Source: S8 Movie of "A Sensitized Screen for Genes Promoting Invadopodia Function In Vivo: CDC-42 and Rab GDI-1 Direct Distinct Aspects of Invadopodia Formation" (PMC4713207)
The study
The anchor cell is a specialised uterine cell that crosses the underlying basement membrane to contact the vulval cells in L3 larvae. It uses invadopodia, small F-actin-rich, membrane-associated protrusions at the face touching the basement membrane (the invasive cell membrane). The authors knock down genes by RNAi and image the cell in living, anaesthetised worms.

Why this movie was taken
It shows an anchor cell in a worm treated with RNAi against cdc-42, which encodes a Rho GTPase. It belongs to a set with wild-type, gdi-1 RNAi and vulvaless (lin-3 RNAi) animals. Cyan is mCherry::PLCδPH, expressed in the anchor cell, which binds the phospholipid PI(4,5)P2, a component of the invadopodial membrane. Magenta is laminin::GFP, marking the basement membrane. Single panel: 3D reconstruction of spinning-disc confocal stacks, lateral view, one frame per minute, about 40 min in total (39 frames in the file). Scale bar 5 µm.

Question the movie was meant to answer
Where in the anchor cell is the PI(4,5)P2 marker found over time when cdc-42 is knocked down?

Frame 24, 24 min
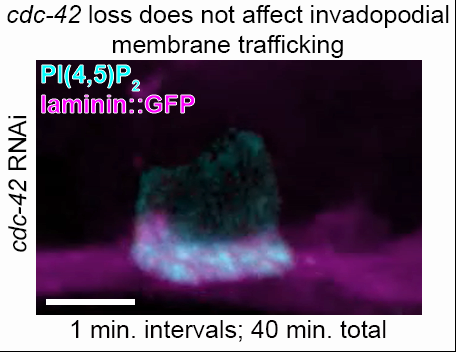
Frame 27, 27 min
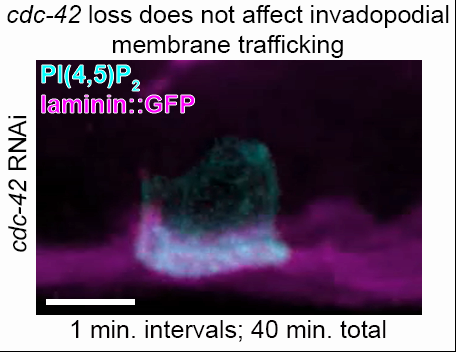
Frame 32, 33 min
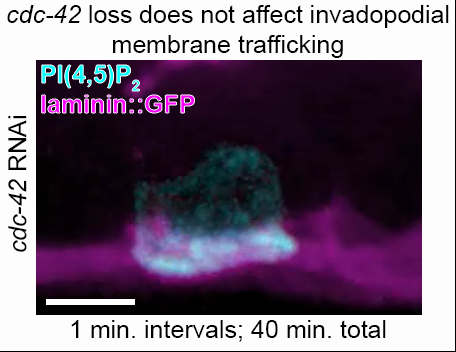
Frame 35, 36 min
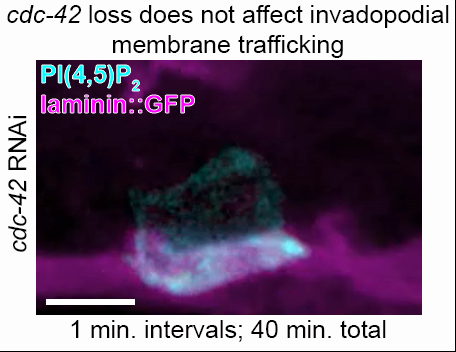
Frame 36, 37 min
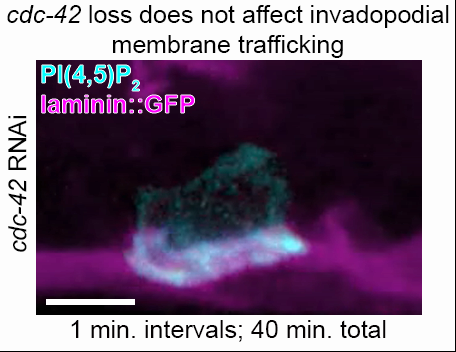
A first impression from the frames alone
A long-lived PI(4,5)P2 focus turns into a tapered basal corner. Seen: most foci in this cell come and go in minutes, but this corner stays enriched for about 16 min, becomes the strongest site by about 36 min and tapers over 1 µm beyond the flank. Established: wild-type invadopodia normally turn over within minutes. Inference: this may be a different structure, such as a lateral adhesion, a slow protrusion along the sheet or stacked folded membrane. It could mark a shift from pushing through the sheet to extending along it.

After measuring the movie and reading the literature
A bright, tapering foot at a cell corner
In one worm cell, a bottom corner slowly brightens over about 16 minutes and becomes pointed, but bright or pointed corners also appear in a normal cell and in the paper's own figures.

What cannot be tested comes first: this cell carries no actin, integrin or general membrane marker, so what the bright corner is made of, and why it lasts, is inference.

The anchor cell presses a PI(4,5)P2-rich underside onto the basement membrane. The first reader saw one corner stay bright and become pointed. That is present in this one cell. Relative to the rest of the basal band the corner averages 0.84 at frames 12-23, 0.96 at 24-31 and 1.13 at 32-39. Its peak is at least 0.9 of the brightest interior spot for 16 frames running. A stricter test gives a run of only 7, and an interior spot wins at frame 37. It is a slowly rising corner, dominant only late.

The pointed extension is less special. The same corner overhung the flank in the first four frames and carried a thin process, overhanging by up to 2.9 µm, at frames 12-24. Against a tracked laminin landmark the tip gains about 0.6 µm late on, but only 0.2-0.5 µm from first frame to last. This speaks against a late switch to travelling along the sheet. I had linked loss of the process to the brightening. The two are close in time once, but earlier the corner is equally dim with the process (0.84) and without it (0.86), so a causal link is unsupported.

Elsewhere, one corner overhangs by more than 1 µm for long runs in 3 of 3 other lateral movies, helped by sloping flanks. A corner near the maximum for at least 8 frames occurs in 1 of 3 (wild type). A growing taper occurs in 1 of 3 (gdi-1 RNAi), where it is not the bright site. The full combination, 16 bright frames with growth, occurs in 0 of 3.

The paper prints this cell with its bright tip in Fig 6D. S3 Fig shows pointed feet in wild type and knockdown cells. Most telling, S1 Fig B shows, from below, a PI(4,5)P2 focus at a pointed edge of another cdc-42 RNAi cell, overlapping F-actin and arrowed by the authors as an invadopodial marker. The passages read never discuss such corners.

The best reading is ordinary gathering of invadopodial membrane at a rim of the footprint, perhaps exaggerated by stacked membrane: with the same PH domain, zygote foci proved to be filopodia (PMC6679585). What remains new is the duration, in one cell. Fig 1F allows about 5% of invadopodia to last 5 min or more, scored in ten-minute windows, so a 16-min structure is rare but was not measured.

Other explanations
1. Membrane geometry or projection as the main cause (about 20%; may also contribute to the best reading). For: PH-PLCδ1 foci in the worm zygote are filopodia without lipid enrichment (PMC6679585); a narrow corner stacks membrane; the tissue tilts; net tip advance from frame 1 is only 0.2-0.5 µm. Against: the thin process at frames 12-23 did not make the corner bright. Deciding test (general membrane marker, other axis) cannot be run.
2. A long-lived or serially renewed invadopodium (about 10%; grades into the best reading). For: S1 Fig B edge focus with F-actin; about 5% of invadopodia in cdc-42 RNAi last 5 min or more, in a ten-minute scoring window. Against: broad and drawn out sideways.
3. A distinct lateral adhesion, or a switch from pushing through to extending along the sheet (about 7%). Against: sideways extension already at frames 1-4 and 12-24; net advance small; similar feet in other genotypes. No integrin data.
4. Post-breach invasive protrusion, bleaching or display scaling alone (together about 3%). No laminin gap is visible under the foot; ratios are within-frame.

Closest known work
PMC4713207 (source, opened in passages and figures) is nearest: same cell and foot printed in Fig 6D, edge focus with F-actin in S1 Fig B, similar feet in S3 Fig. Left as new: only the time course (corner near the interior maximum for 16 consecutive frames in one cell) and the preceding thin process.
PMC6679585 (opened in passages): PH-PLCδ1 foci in the C. elegans zygote are filopodia explained by topology; same probe and ambiguity, different cell and time scale.
PMC7815685 (review, opened in passages): invadopodia, then one netrin/UNC-40-directed protrusion, and Rac compensation; no extension along the sheet in the passages read.
Primary papers on anchor-cell membrane recycling, UNC-40 clustering and lysosome-fed protrusion were not returned by searches and were not tested; absence from print is not established.

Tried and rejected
My first landmark estimate (0.9 µm advance, ridge read by eye) is withdrawn for a check's measurement. Tip-to-left-flank in a check is discarded (flank finder locked on the crop edge), as are a check's flank lines late in the movie. Discarded in a check: main frame 5 (mask spill), gdi-1 frames 37-39 left side, lin-3 late frames. Tip thickness is confounded by the thin process. Ventral F-actin averages were only displayed. gdi-1 flags a repeated frame 2, and frames 1-5 are almost identical.

